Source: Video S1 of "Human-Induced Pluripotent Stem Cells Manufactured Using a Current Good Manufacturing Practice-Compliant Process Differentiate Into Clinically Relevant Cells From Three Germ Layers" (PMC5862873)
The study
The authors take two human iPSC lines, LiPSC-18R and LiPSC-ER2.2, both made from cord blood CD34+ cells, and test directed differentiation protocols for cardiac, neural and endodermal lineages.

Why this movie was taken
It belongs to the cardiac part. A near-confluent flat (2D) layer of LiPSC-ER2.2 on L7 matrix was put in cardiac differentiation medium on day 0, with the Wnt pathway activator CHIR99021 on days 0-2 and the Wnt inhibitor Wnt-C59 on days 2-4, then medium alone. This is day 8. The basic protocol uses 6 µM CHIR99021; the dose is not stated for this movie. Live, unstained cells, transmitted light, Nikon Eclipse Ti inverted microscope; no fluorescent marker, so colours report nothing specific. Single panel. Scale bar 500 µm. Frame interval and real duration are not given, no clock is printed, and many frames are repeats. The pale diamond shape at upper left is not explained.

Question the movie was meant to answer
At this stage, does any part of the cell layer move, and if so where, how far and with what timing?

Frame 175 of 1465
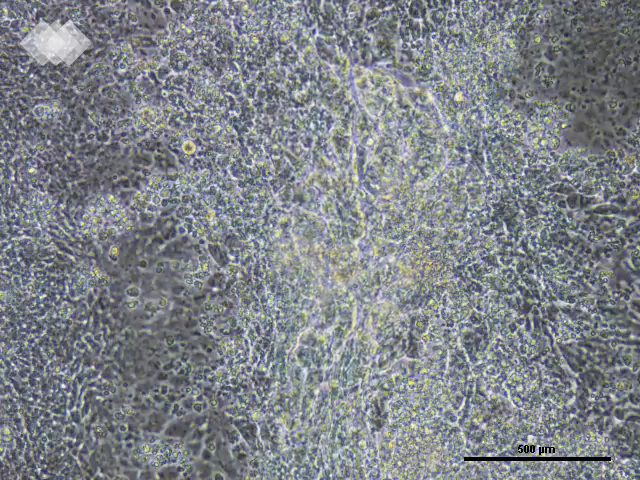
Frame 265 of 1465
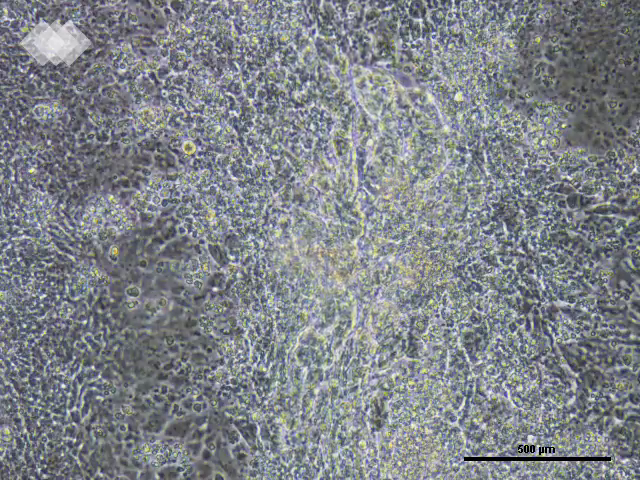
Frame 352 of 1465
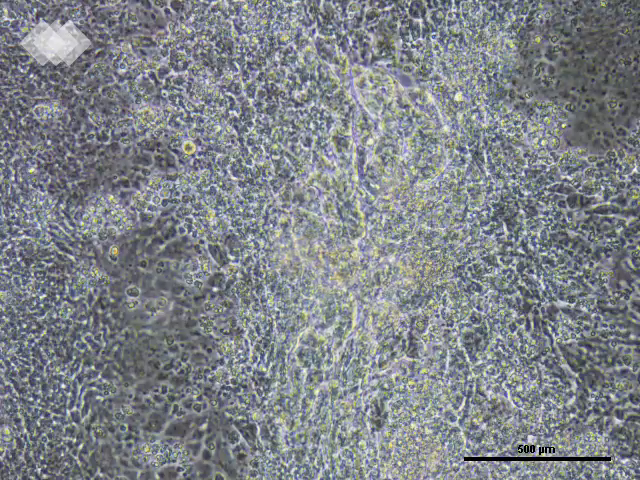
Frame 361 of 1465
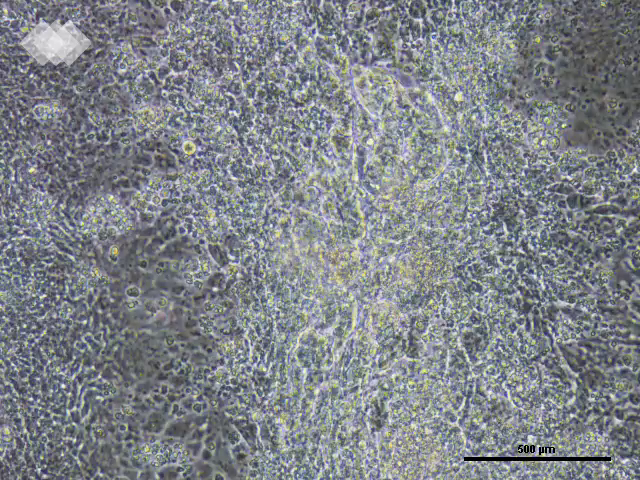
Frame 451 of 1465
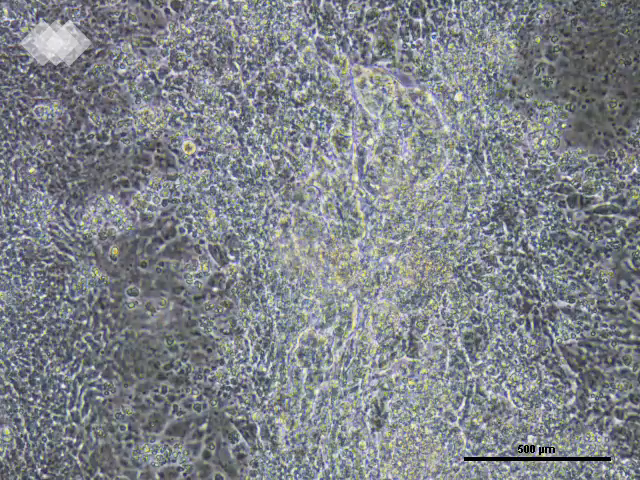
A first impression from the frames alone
A second patch contracts after every second beat of the main band. Tracked displacement in the notes shows the arch patch drawing in 3-4 µm per side after beats 2, 4, 6, 8, 10 and 12 and staying within about half a micrometre after the other beats that could be followed. The main band pulls 10-11 µm on every beat, so passive drag cannot explain the alternation. Six responses in strict alternation imply some coupling between two muscle groups in one day-8 layer. Conduction block, slow recovery, or a slow oscillator entrained 1:2 could each produce it. The background mentions no such pattern.

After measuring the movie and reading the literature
Second heart-muscle patch twitches on every other beat
In one movie of young lab-grown human heart cells, a small patch contracts after every second beat of the neighbouring main band (six times out of six), but its lag is unsteady, so whether the two are linked or merely run at nearly a 1:2 rate is untested.

A flat layer of human iPSCs, eight days into cardiac differentiation, contains one obvious beating band. The first reader noticed a second patch, under an arch of tissue to its right, that contracts after every second beat.

What is untested comes first: whether the two are coupled, and in which direction. That needs dye imaging, pacing, a cut, or a longer recording.

What is seen is solid, in one field. The arch limb moves 4.4-5.0 µm after 6 of 6 even beats and at most 0.6 µm after 6 of 6 odd beats. The main band is equally strong on both. A blind count of beats per image block finds the half-rate patch without guidance. The arch draws toward its own centre while the band relaxes, so it is active contraction, not drag. The footage is compressed and refreshes about every six frames, but key frames show no hidden odd-beat motion and drifting debris rules out a loop.

The first reader's inference was too strong. The lag is 19, 32, 27, 21, 29 and then 48 frames of a 120-frame cycle, and the rate ratio is 2.05. Two unconnected patches at that ratio would alternate throughout about 70% of the time. In Video S2, same line at day 14, two patch groups do beat at unrelated rates. S4 beats as one, S3 is a weak test, S5 and S6 are too coarsely sampled.

One relation argues for interaction. After each of five arch contractions, the next even main beat comes 214-218 frames later, tighter than the lag or the main interval. Allowing for the other relations tried, independent oscillators match this in 0.6-1.0% of simulations and a randomly lagged driven arch in 0.24%. Against it: five values, found after the fact; tighter than a two-frame timing error would allow; looser for odd beats; no difference between main intervals after even and odd beats; no tracking between arch and main intervals. A predicted late thirteenth beat is undecided. Weak interaction is my best guess at 45%, independence 33%, block or slow recovery 19%.

The source paper speaks of synchronized beating areas; text passages and every cardiac figure opened give no beat timing. The nearest paper, PMC12900431, shows entrainment of paced human iPSC heart-cell spheroids and a model with 2:1 locking. What is left as new is one spontaneous 1:2 pattern between two patches of a day-8 sheet. It is a familiar kind of rhythm, cause unresolved. Fifty or more arch beats with a real clock would separate drift from locking.

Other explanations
1. Two uncoupled patches with ratio near 2.05 (33%). For: ratio 2.05; lag wanders over phase 0.16-0.41; S2 shows independent patches in this line. At ratio 2.02-2.08 independence gives strict alternation across six events 70% of the time, 35% within the observed spread. Against: over a broad ratio prior only 2.6%, and the tight arch-to-even-beat interval (0.6-1.0% corrected).
2. Conduction block or slow recovery, arch driven by main band (19%). For: every one of 6 arch contractions follows a beat; poorly coupled bridges slow conduction. A lag that varies with recovery was not modelled and could fit better than the random-lag model. Against: lag of 16-40% of a cycle over roughly 220-330 µm, whereas the main band activates about 780 µm apart within a few frames; lag varies 2.5-fold; published fibroblast-bridge delays are milliseconds.
3. Stretch-triggered contraction (2%): main pull moves the arch top on every beat but is equal on odd beats; not excluded with slow recovery.
4. Drag, codec, loop or frozen-block artefact (1%): contradicted by direction, timing, key frames, debris.

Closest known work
Nearest: PMC12900431 (opened at passages): hiPSC-cardiomyocyte spheroids paced through a coupled light-responsive spheroid show phase resetting and N:M entrainment; its two-pacemaker parasystole model gives 2:1 locking. Same: human iPSC heart cells, oscillators, 2:1. Differs: imposed pacing of spheroids and a model of patients. Left as new: a spontaneous 1:2 pattern between two patches of one day-8 differentiating sheet, n = 1, mechanism unknown.
PMC8178324 (opened at passages): two hES-cardiomyocyte clusters put in contact adopt one common slower interval; 1:1, not 1:2.
PMC3123623 (opened at passages): fibroblast bridges lengthen delay between cardiomyocytes to milliseconds; no every-second-beat response in passages read.
PMC4710702 (opened at passages): regional calcium synchrony varies in iPSC-cardiomyocyte clusters; no match for 2:1, asynchronous or independent.
PMC5339708 (opened at passages): monolayer pacemaker and activation maps; no 2:1 in passages read.

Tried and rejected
Passive drag (arch contracts as main band relaxes, opposite direction at its top); looped or spliced footage; hidden odd-beat motion behind codec skips, checked at key frames; alternation of main amplitude (none); main intervals after even versus odd beats (120.2 vs 120.7, none); fixed conduction delay (varies 19-48 frames); arch and main two-beat intervals tracking each other (r = 0.14); same alternation in S2, S3, S4 (not found). Late beat 13: undecided.

